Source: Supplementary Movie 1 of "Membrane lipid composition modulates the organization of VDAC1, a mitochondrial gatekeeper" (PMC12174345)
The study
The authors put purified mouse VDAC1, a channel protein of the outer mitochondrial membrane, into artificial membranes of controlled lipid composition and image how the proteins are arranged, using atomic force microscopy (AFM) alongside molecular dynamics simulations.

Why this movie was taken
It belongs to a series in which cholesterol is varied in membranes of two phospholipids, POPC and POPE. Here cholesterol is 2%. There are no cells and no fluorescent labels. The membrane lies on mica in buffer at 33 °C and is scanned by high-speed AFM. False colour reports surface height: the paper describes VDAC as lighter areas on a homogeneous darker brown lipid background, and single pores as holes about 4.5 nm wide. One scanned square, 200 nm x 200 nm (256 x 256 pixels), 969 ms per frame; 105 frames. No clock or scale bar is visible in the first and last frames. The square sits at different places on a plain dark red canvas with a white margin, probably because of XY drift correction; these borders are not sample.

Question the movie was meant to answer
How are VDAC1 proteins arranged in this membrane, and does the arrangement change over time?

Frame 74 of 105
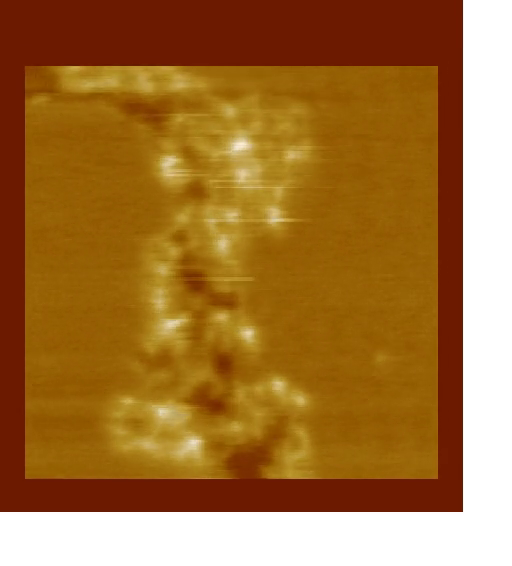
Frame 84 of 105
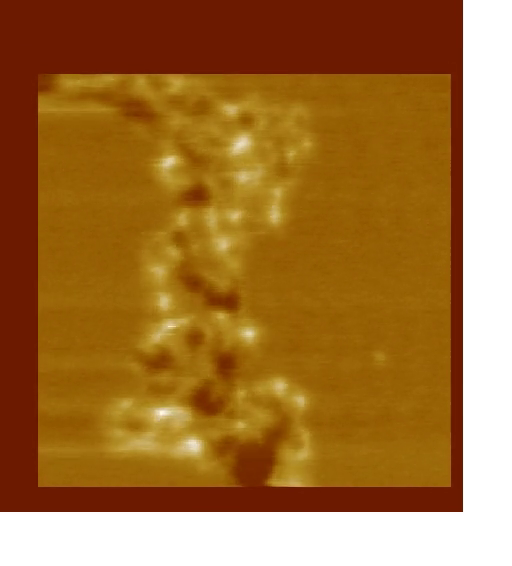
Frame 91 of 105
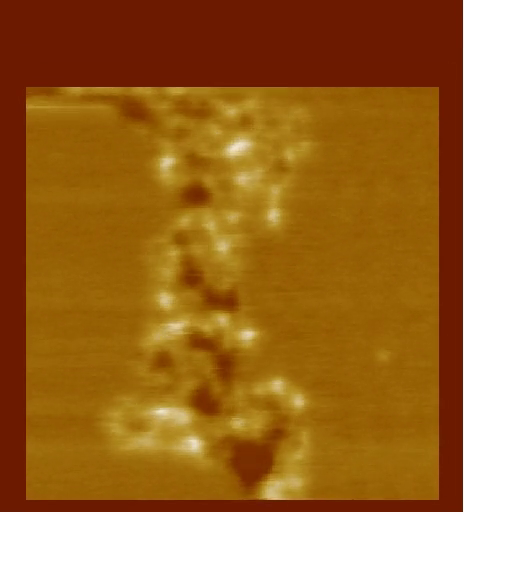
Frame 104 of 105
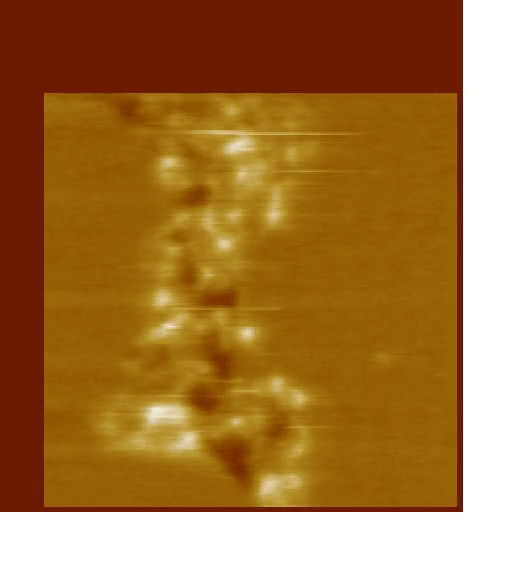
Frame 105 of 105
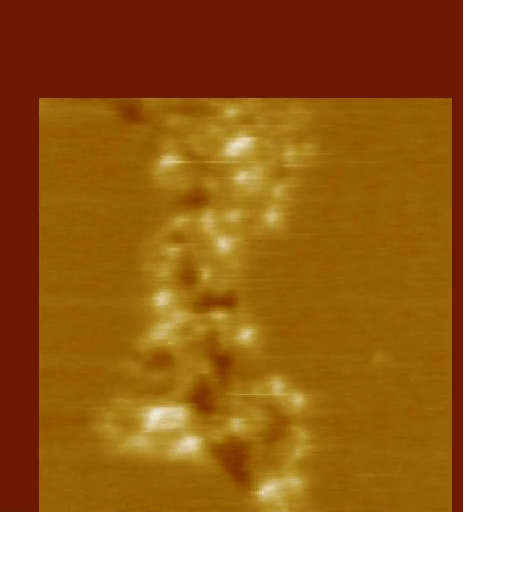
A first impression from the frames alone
A deep hollow bordered partly by bare lipid, with a nearly straight edge between protein knobs. Frames show: as drift exposes this hollow (clearest in 84, 87, 91, 93), it is roughly triangular with an even floor. One side runs almost straight against smooth bilayer, with no raised protein rim, from the lower-left cluster to the knobs at the bottom tip. That side stays fairly straight after the opposite side fills (96-105). Established: line tension rounds free lipid pores and tends to close them. Inference: the edge may be a taut lipid boundary pinned at both ends by VDAC1, so the assembly holds open a gap it does not fully line. This goes beyond the notes, which only associate hollows with protein.

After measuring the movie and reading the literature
One VDAC-bordered hollow has a bare lipid side
A roughly 20-nanometre hollow beside a strand of VDAC1 channels has a short side, about 10-13 nanometres long, with no visible protein rim in all 19 frames tested, but this is one edge in one film and nothing measured shows that it is under tension or that the hollow goes right through the membrane.

What could not be tested comes first. The movie has no height scale, no protein-free control, no rotated scan and no force series, so whether this hollow reaches mica and whether its edge is under tension are unknown.

VDAC1 at 2% cholesterol forms loose strands with dark hollows. The reader proposed that one hollow at the lower border has a straight side of bare lipid, pinned taut by protein at both ends.

The rimless stretch is seen. In 19 of 19 frames (87-105) the surface just outside the lower part of the side is within the noise of plain bilayer, while the upper part rises onto the lower-left cluster. About 10-13 nm of a 25 nm side is therefore bare. At mid threshold this piece is straight to 0.53 nm rms or better in 17 of 19 frames, but the count below 0.5 nm drops to 11 of 19 at a higher threshold. The side as a whole is not straight in frames 84-93, where a shallow terrace notches it by up to 4 nm.

Evidence on pinning is mixed. The piece is flatter than an arc of the hollow's inscribed circle, and its position follows the cluster (r 0.74), though residual drift would do the same; it follows the bottom knob only weakly (0.38). Its bow points inward in 9 and outward in 8 of 17 clear frames. Across all hollows, 33% of bare and 30% of protein-lined short segments are equally straight, against 64% for repeated views of this edge. Among five other hollow positions, the upper one clearly has a long bare side towards smooth bilayer; the central one is almost fully ringed. A fast-axis artefact is unlikely but not excluded.

Floors darken with hollow width, as limited tip access would give, and floor level varies between frames.

The paper describes strand dynamics but I found nothing on hollow rims. Fig 4, S2, S6 and S8 were viewed; S6b seems to show similar hollows, uncommented.

The nearest paper opened shows pneumolysin pores with a protein arc and a lipid edge. Left as new is one rimless stretch on one VDAC1 hollow. I judge ordinary irregular defect geometry most likely (about 65%, inferred) and a pinned, tense edge possible (about 18%, untested).

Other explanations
(1) Taut lipid edge pinned at both ends by VDAC1, as proposed (about 18%). For: rimless in 19 of 19 frames; flatter than the hollow's inscribed circle; stays so after the hollow halves; correlation with cluster 0.74, and scatter falls from 1.07 to 0.73 nm when referred to the cluster. Against: weak correlation with the bottom knob (0.38, the knob being cropped by the border); bow has no stable sign; angle varies 46-69 degrees at mid threshold; the whole side is notched in 84-93; one edge, no tension test.
(2) Tip or scan artefact making the edge (about 10%). Against: oblique to the fast axis; dx-gradient skew 0.00 (sd 0.19, 105 frames); target wall width 4.35 nm equals right-facing bare walls (4.35 nm). For: left bare walls elsewhere are wider (5.32 nm), line flattening alters some rows, and the bare wall was wider than its opposite wall in 9 of 11 frames.
(3) Unresolved low protein along the side (about 7%): not excluded; terrace in 84-93 and small positive medians (+3 to +10) in 99-105, within bilayer noise.
Depth, separate: floors darken with hollow width (p10 191 at 4-7 nm to 164 at 16-22 nm), as limited tip access predicts. Green-channel depth is about 37-66 units against 73-96 for the brightest knobs. A through-hole is neither shown nor excluded.

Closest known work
Nearest opened: PMC4043118 (pneumolysin arcs). Cryo-ET resolves 'the lipid closing the pore edge on the far side of the protein arc'. Same: opening lined partly by protein, partly by lipid. Differs: specialised toxin, regular arc, proven perforation. Left as new: only that a VDAC1 strand hollow shows a rimless stretch, without proven depth.
PMC6043855 (gasdermin-D AFM, opened): arcs, slits and rings each able to form transmembrane pores.
PMC6572617 (adenylate cyclase toxin AFM, opened): arcs and rings piercing POPC on mica, depth -3 to -5 nm; calibrated, unlike here.
PMC13652541 (VDAC1 HS-AFM with VBIT-4, opened): drug-induced defects 10-20 nm wide and 3-4 nm deep, VDAC pores 0.8-2.5 nm deep, control protein-free bilayer without defects. Same protein and technique; no partly lined strand hollow in the passages read.
PMC4755111 (Bax rings, opened): no lipid-edge measurement.
Could not be opened: PMC1170507 (streptolysin free lipid edge), PMC4755113 (Bax arcs).
No paper found in these searches reports a straight bare edge pinned by VDAC1.

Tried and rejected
Automatic contour selection failed in several windows, redone with seeds (3 of 15 missed). Blunter bare wall as a sign of tip parachuting: not supported movie-wide, though left bare walls elsewhere are wider. Nanometre calibration abandoned. My first report used the edge's 3.7 nm shift against pinning; a check shows it tracks the cluster (r 0.74), so withdrawn. It also said bare sides are common; narrowed, because only 1 of 5 other hollow positions clearly faces smooth bilayer over 9 nm or more. It misquoted knob shifts: a check gives about 6 px for the cluster and 8 px for the bottom knob.

